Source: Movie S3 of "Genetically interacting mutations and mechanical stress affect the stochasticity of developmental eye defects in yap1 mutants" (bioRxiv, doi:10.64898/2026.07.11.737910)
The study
The authors use live imaging, genetics and drug or heat treatment of zebrafish embryos to ask why yap1 nl13 mutants only sometimes, and often in one eye only, develop coloboma (failure of the ventral choroid fissure of the eye to close).

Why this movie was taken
It belongs to a pair (S3, S4) used to follow early retinal pigment epithelium (RPE) cells in control and yap1 nl13/nl13 embryos. The genotype here is not labelled; S3 is probably the control, but this is unsure. Green is the E1-bhlhe40:GFP transgene, used to mark RPE cells; grey is an RFP-tagged histone marking all nuclei. Live confocal imaging, lateral view of the eye, single panel. The printed clock runs from 0 to 10 h 21 min 33 s over 21 frames (about 31 min apart if evenly spaced). In the related figure, time 0 is the stage of RPE specification; whether this clock starts there is not stated. Scale bar 20 µm.

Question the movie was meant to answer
Where and when do GFP-marked cells appear, and how do their number, shape and position relative to the rest of the eye change over time?

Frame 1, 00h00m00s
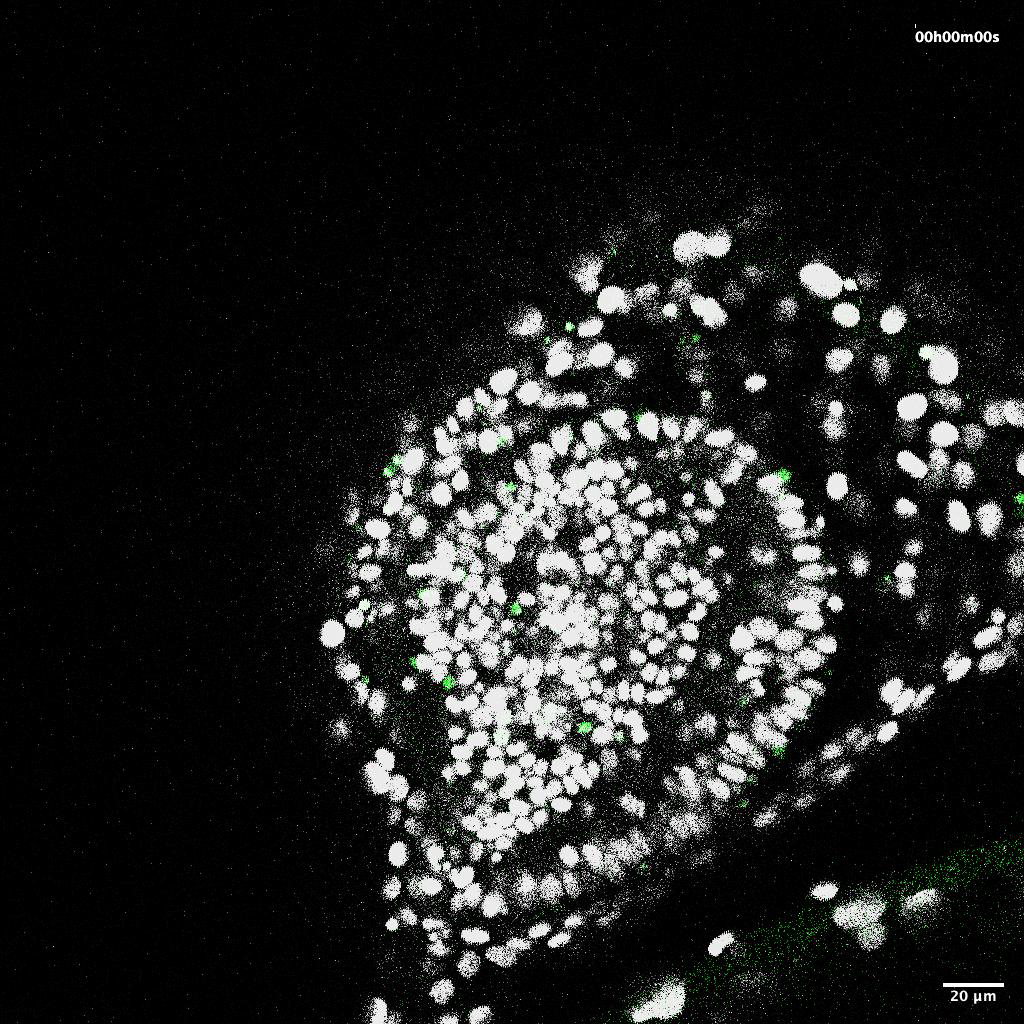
The retina and its retinal pigment epithelium (RPE) grow from one sheet of neuroepithelium, the optic vesicle. In zebrafish, other work shows that RPE begins as a small dorsomedial group of progenitors, which switches on bhlhe40, flattens and spreads around the back of the retina with little division. Meanwhile the retinal layer bends into a cup, and its ventral margins later meet at the choroid fissure. Yap1, a co-activator working with TEAD factors, promotes RPE fate, so losing it could leave too few RPE cells or stop them reaching the ventral eye, which might affect fissure closure. The E1-bhlhe40:GFP reporter lets us follow when these cells appear and how far they spread; genotype is unlabelled here.

At this point the eye is a crowded epithelium without a recognisable RPE population. Histone-RFP nuclei pack its centre, and a band of nuclei curves around part of it across a nucleus-poor gap; this probably reflects a folding primordium cut in section, though the layers cannot be assigned securely. GFP appears only as specks smaller than nuclei, scattered inside and outside the eye, so they are more likely debris or background than RPE cells. The diffuse signal beneath the head is probably yolk autofluorescence. Either the enhancer is not yet active, or GFP is still too weak to detect, or the first RPE cells lie outside this optical plane.

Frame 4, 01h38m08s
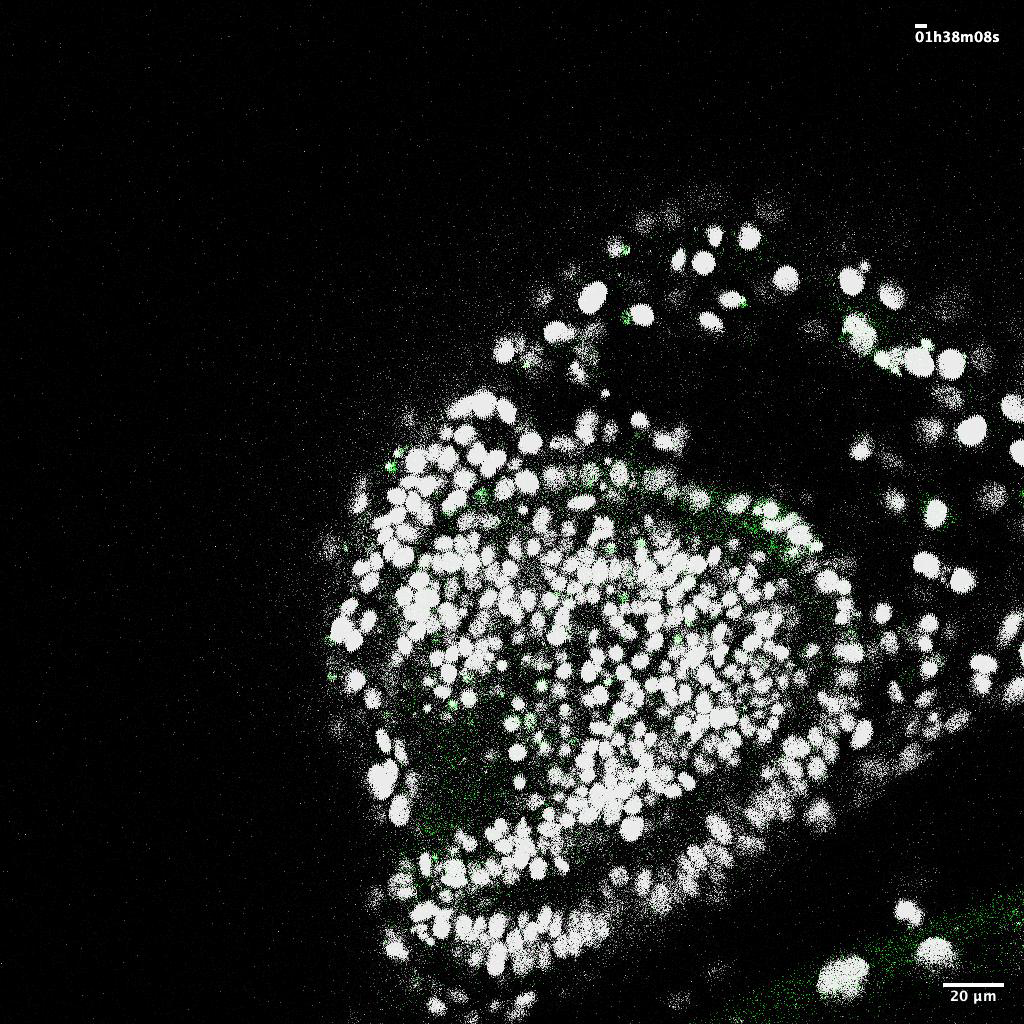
The first RPE progenitors are probably now switching on bhlhe40. A faint, continuous GFP signal has appeared along the dorsal outer band of the eye, strongest toward its posterior end. It fills the cytoplasm around several neighbouring nuclei, unlike the earlier isolated specks, and was barely detectable half an hour before. Because GFP must be made and mature, the enhancer probably became active earlier. This restricted dorsal start matches the dorsomedial onset reported for this line at 16–17 hpf [PMC8530511] and suggests that the dorsal part of the outer band is the presumptive RPE layer; its ventral part shows no comparable signal.

The primordium is also reshaping: its dorsal border lowers, its outline elongates, and a nucleus-poor region widens at its anterior-ventral side. This fits continued folding of the cup, although embryo growth or a shifting optical plane could contribute, and could also have brought already-labelled cells into view. A weak haze has risen in that nucleus-poor region and through the retina. It outlines no cells, and this line is known to give a faint, transient signal in early retinal progenitors [PMC8530511], so I would not count it as RPE. A second faint patch lies among surface nuclei above and behind the eye, outside its epithelium, so it is probably not RPE either.

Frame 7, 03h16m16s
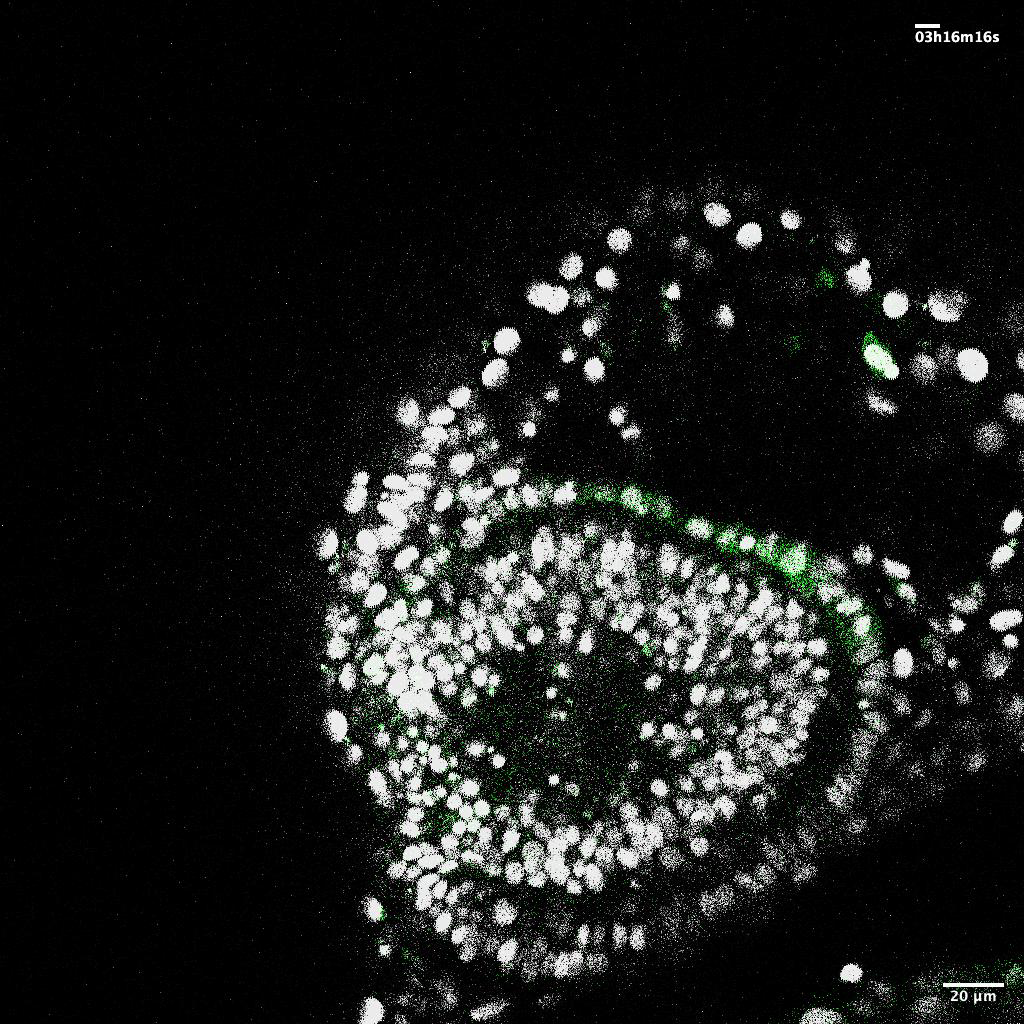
The RPE progenitors are now a distinct domain of the outer layer. The bhlhe40 reporter strengthened over this interval, and its signal now runs along most of the dorsal outer layer and bends over the posterior shoulder, still strongest dorsoposteriorly. GFP build-up, new cells switching on the enhancer and labelled cells spreading could each contribute; without tracked cells I cannot separate them. The labelled layer is mostly one nucleus deep and about 10 µm thick dorsoposteriorly, and its nuclei are not clearly flattened. The ventral outer layer remains unlabelled, with elongated, closely packed nuclei, so RPE has not visibly reached the fissure region.

The retina is probably cupping: the nucleus-poor region that opened anteroventrally now lies centrally and is ringed by retinal nuclei, perhaps as cytoplasm at the retinal cells' basal ends, though a changing section could contribute. A nucleus-poor gap still separates the outer layer from the retinal nuclei. A few GFP-bearing cells above and behind the eye, one of them bright, changed shape and brightened over this interval; they are separate from the outer layer and their identity is uncertain.

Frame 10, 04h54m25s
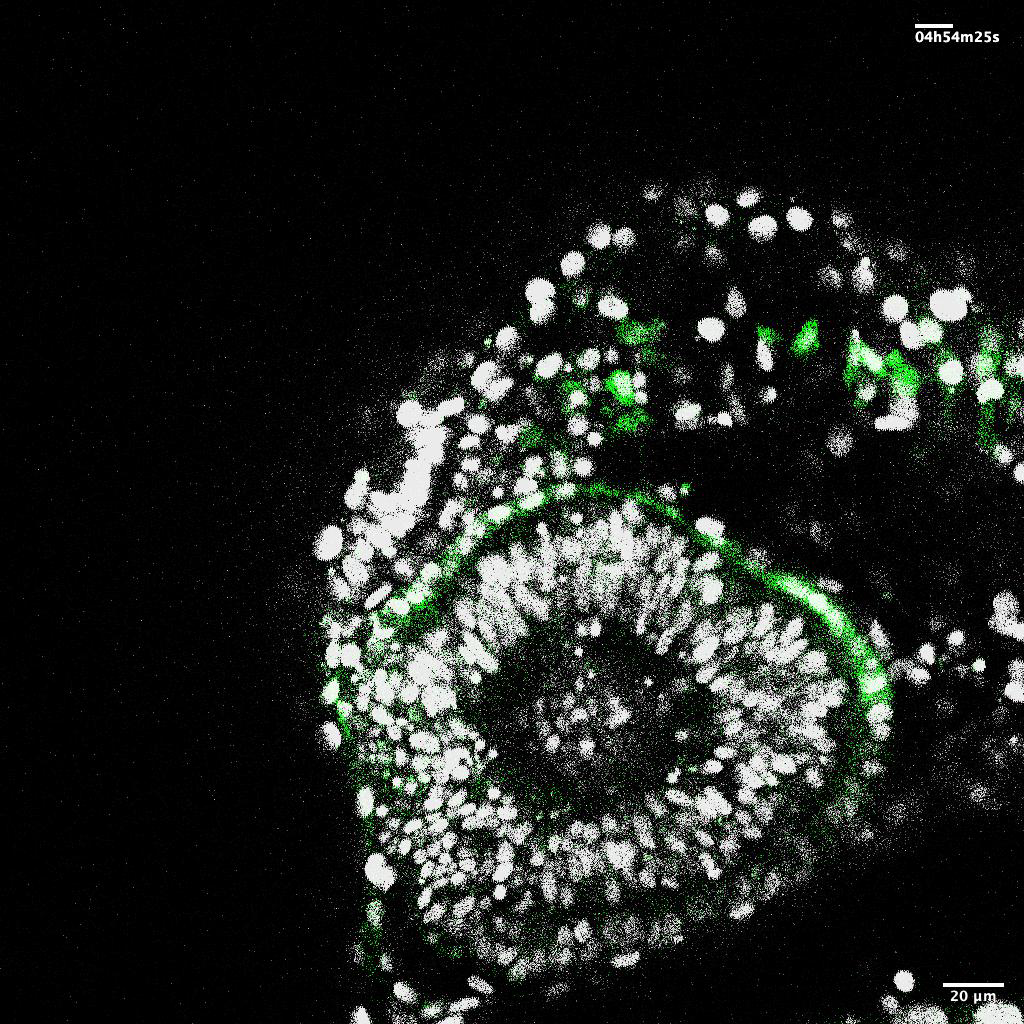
The RPE is now flattening as it spreads around the retina. Its bhlhe40 reporter brightens while the layer thins to a strip about 4 µm thick over the dorsal eye, with widely spaced nuclei, and the nucleus-poor gap beneath it closes there, bringing RPE against retina. Thinning begins dorsally; the posterior shoulder is still about 9–11 µm thick. Labelled cytoplasm reaches further ventrally along the posterior side and now lines the anterodorsal side. Flattening can enlarge RPE cells' area without division, although new reporter expression could also advance the front. The ventral margin still lacks a clear RPE layer.

The retinal nuclei have become elongated and radially aligned, as expected of a pseudostratified neuroepithelium. The ventral outer row of nuclei is dimmer and looser. In other work its cells move around the rim into the retina [PMC8530511], but no cell is seen doing so here, and depth or a section shift could also dim it. The nuclei now in the central space may belong to the lens.

Above the eye, the few early GFP-bearing cells have become many, irregular and scattered; they are probably migrating neural crest, in which this line is known to be active [PMC8530511]. GFP alone therefore does not identify RPE; position in the outer layer is needed too.

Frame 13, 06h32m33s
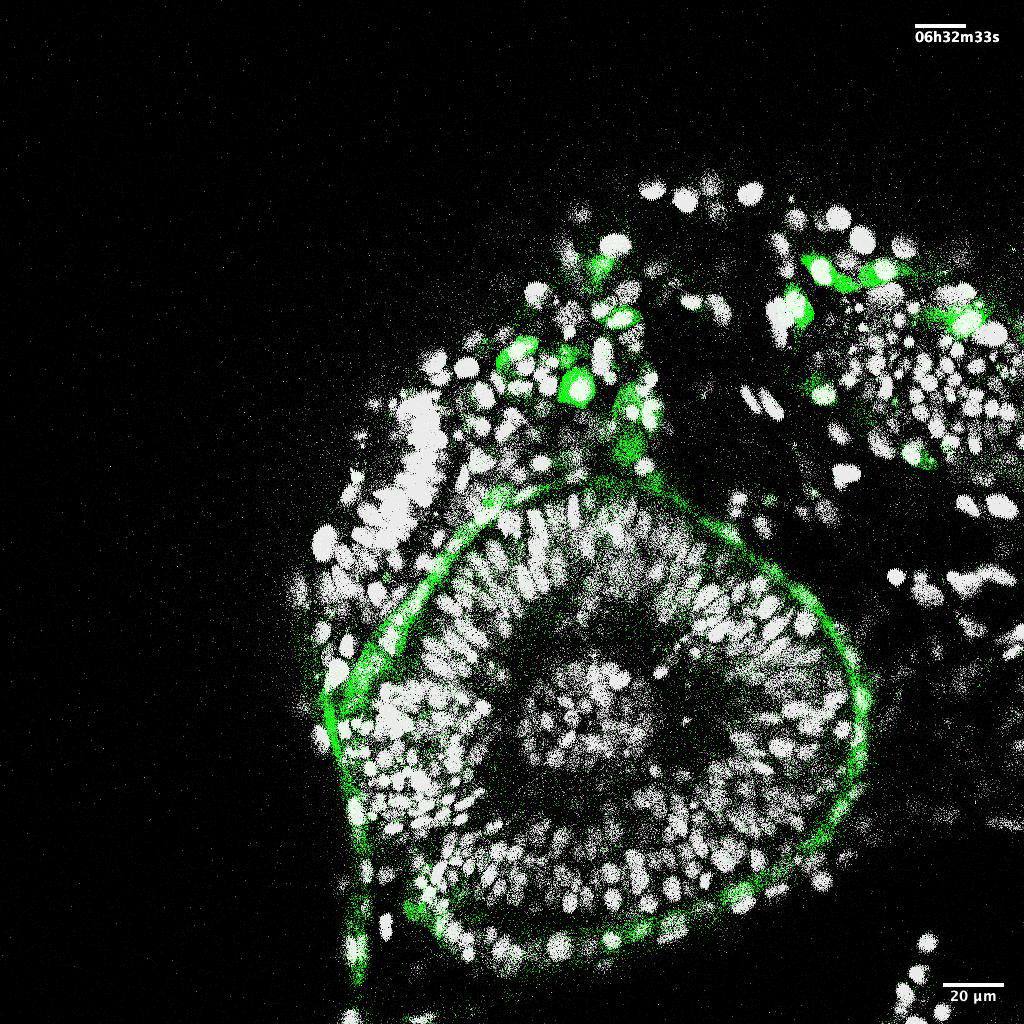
The RPE now wraps most of the way around the retina and reaches its ventral side. The bhlhe40-labelled layer extended down the posterior flank as the thick shoulder flattened to about 6–7 µm, and its front entered the ventral margin in the last half hour. This front was not the only source of ventral labelling. At about 6 h a separate small labelled patch became clear at the anterior end of the ventral margin, ahead of the front, and a weakly labelled row of spaced nuclei still lies between the two. Cells in the patch may have switched on the reporter in place: in other work this line also turns on in the retinal ciliary margin three to six hours after RPE onset [PMC8530511], which fits the delay here. RPE cells entering from another plane remain possible.

Coverage is uneven: the anterodorsal layer stays thicker, and at the anteroventral side packed retinal nuclei still lack a clear RPE cover. The labelled line continuing down from there, clear for about an hour, follows the head surface, so it is probably skin. The fissure may lie in this uncovered region, but its margins are not resolved.

The central nuclei have gathered into a rounder cluster, supporting lens. Brain tissue has come into the section behind and above the eye, so head growth or a shifting plane also affects what is seen. The irregular GFP-bearing cells above the eye keep changing position and shape, consistent with migrating crest.

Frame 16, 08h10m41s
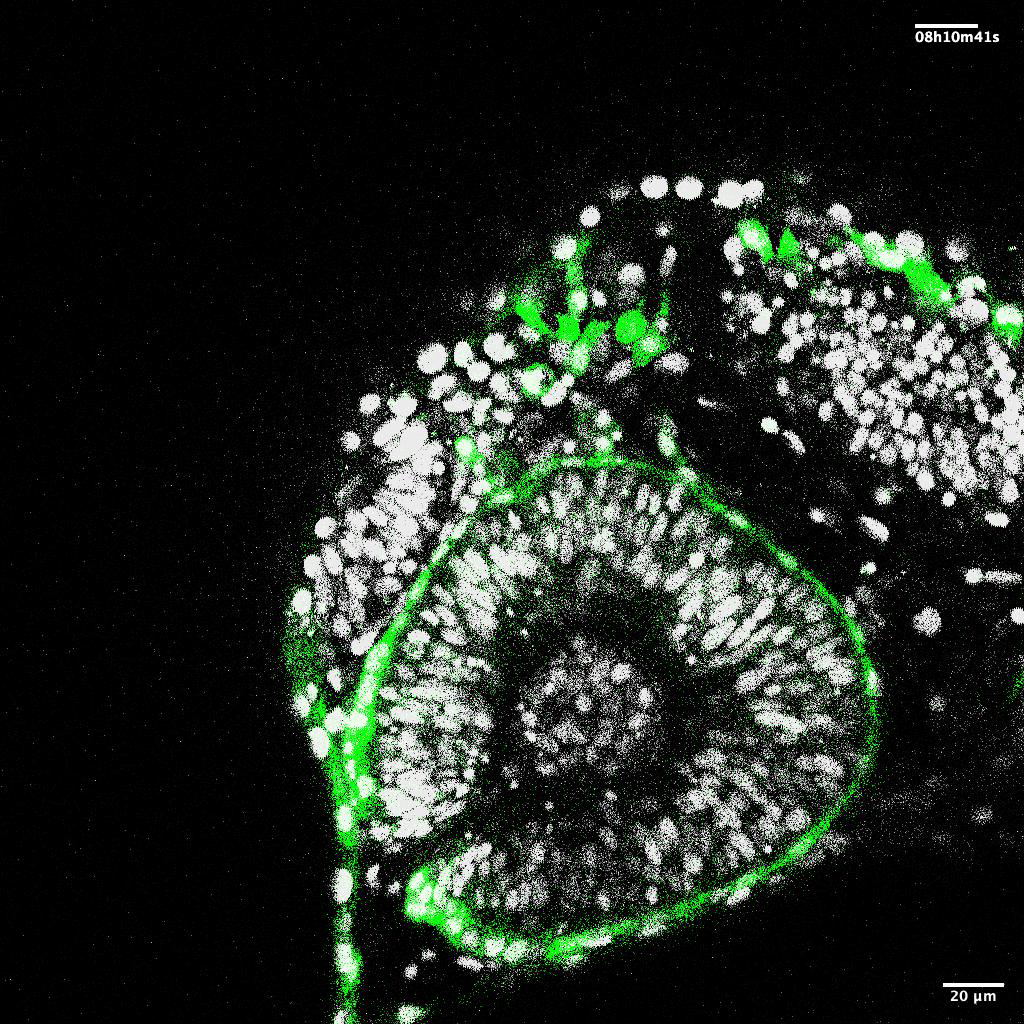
Reporter-labelled layers now flank what is probably the choroid fissure. A nucleus-poor cleft has opened between the anterior and ventral retinal lobes, reaching from the eye's edge to its central space, in the uncovered region suspected earlier. The weakly labelled row between the posterior RPE front and the ventral patch brightened steadily, so the ventral margin is now a continuous layer ending in a bright, several-nuclei-thick cluster at the ventral lip. That persistence argues against a brief section shift as the source of ventral labelling, though not against new expression.

Because the patch lit up ahead of the front, the cluster need not be RPE that has piled up. It could be ciliary-margin cells, where this line is reported to come on more strongly posteriorly than anteriorly [PMC8530511], or stalk-derived cells, which in other work enter both fissure margins [PMC6395882]. RPE cells that have not yet flattened are also possible. Behind it, the posterior RPE has thinned to about 5 µm. Opposite, the thicker anterior front has moved ventrally, but skin lies too close to define its tip. The lips remain apart, so closure is not shown.

GFP-bearing cells transiently pressed against the outer posterodorsal RPE, changing shape and position; these are probably crest cells crawling over the eye, rather than RPE protrusions.

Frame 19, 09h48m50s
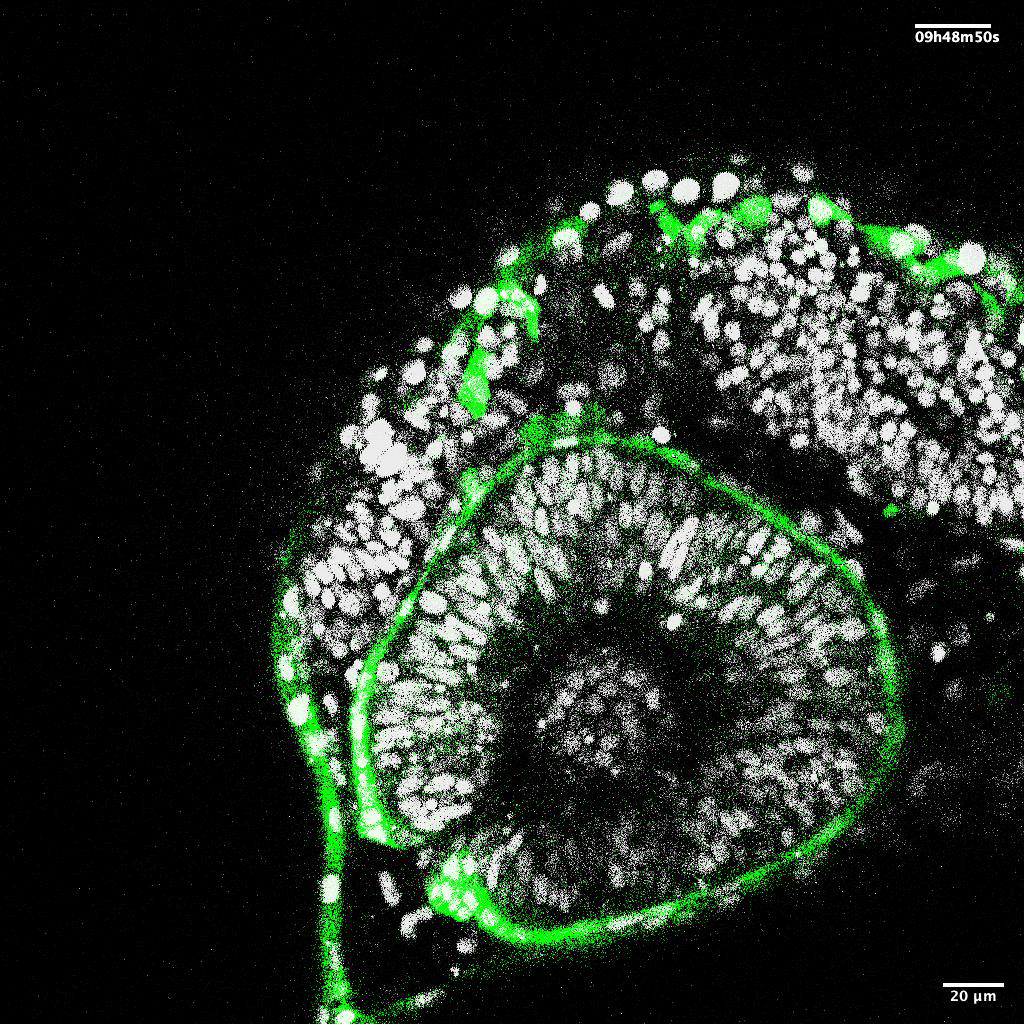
Labelled tissue now borders both lips of the probable choroid fissure, so the reporter-positive layer encloses this section except at the cleft. The anterior layer first became separable from the skin, then thinned to about 8 µm, and its bhlhe40-labelled tip grew inward around the outer edge of the anterior retinal lobe as a hook. The hook suggests that the RPE front is following the retinal rim into the fissure mouth, although newly labelled rim cells would look the same. The ventral lip keeps its bright, crowded cluster of nuclei throughout, while RPE behind it stays thin. Such stable crowding fits a distinct margin population at least as well as RPE that flattens late.

The labelled tips lie closer together, about 6 µm apart against about 11 µm an hour earlier, but a narrow gap remains and no fusion is visible; the brain's growing outline also warns of a section shift. Unlabelled, partly elongated nuclei occupy the space outside the cleft, probably periocular mesenchyme or vascular precursors, which in other work enter the fissure [PMC5826230].

Dorsally, crest-like cells have thinned out directly above the eye in this section; a few remain against the RPE, and others lie under the skin further forward and over the brain.

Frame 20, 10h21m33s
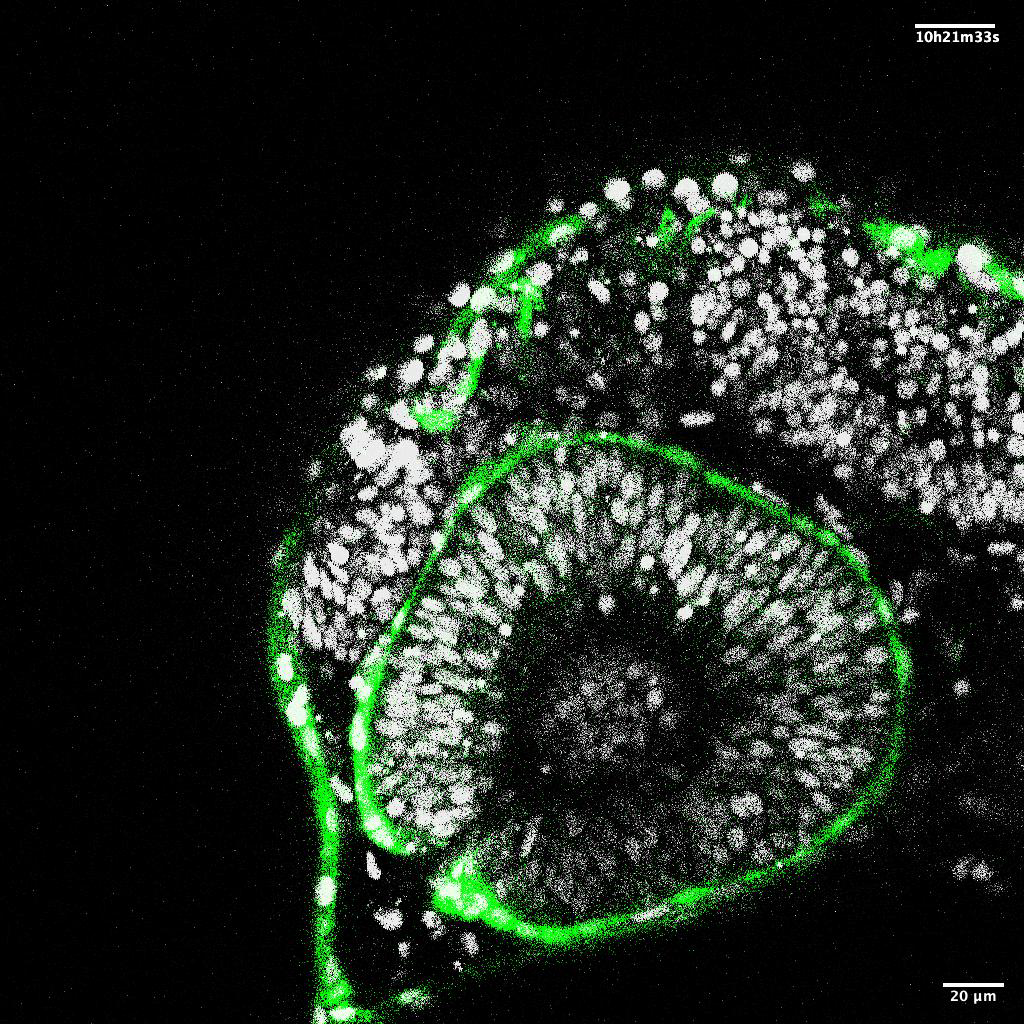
The RPE changes little in this last half hour. The bhlhe40-labelled layer stays continuous and thin around the dorsal, posterior and ventral retina, and remains somewhat thicker anteriorly. Its hooked anterior tip and the crowded ventral cluster still face each other across the probable fissure, now only about 4 µm apart, and the cluster's inner edge reaches slightly further into the cleft. The retinal lobes remain separate, so fusion has not begun here. That is expected: in other work fusion starts at about 35 hpf [PMC7215994], whereas dating this eye from its reporter onset would put it at roughly 25 hpf. Unlabelled nuclei outside the cleft have rearranged, consistent with motile periocular cells; none clearly lines up through it.

The diffuse GFP-bearing patches against the dorsal RPE have mostly gone while the layer beneath stays intact, supporting a separate cell population, probably crest, though a section shift could contribute.

Over the movie, the labelled layer went from a faint dorsal patch to a near-complete sheet in about eight hours, alongside thinning. This is close to the roughly seven hours reported for RPE expansion in this line [PMC8530511]. Whether the fissure later closes, and whether this embryo is the control, cannot be judged here.

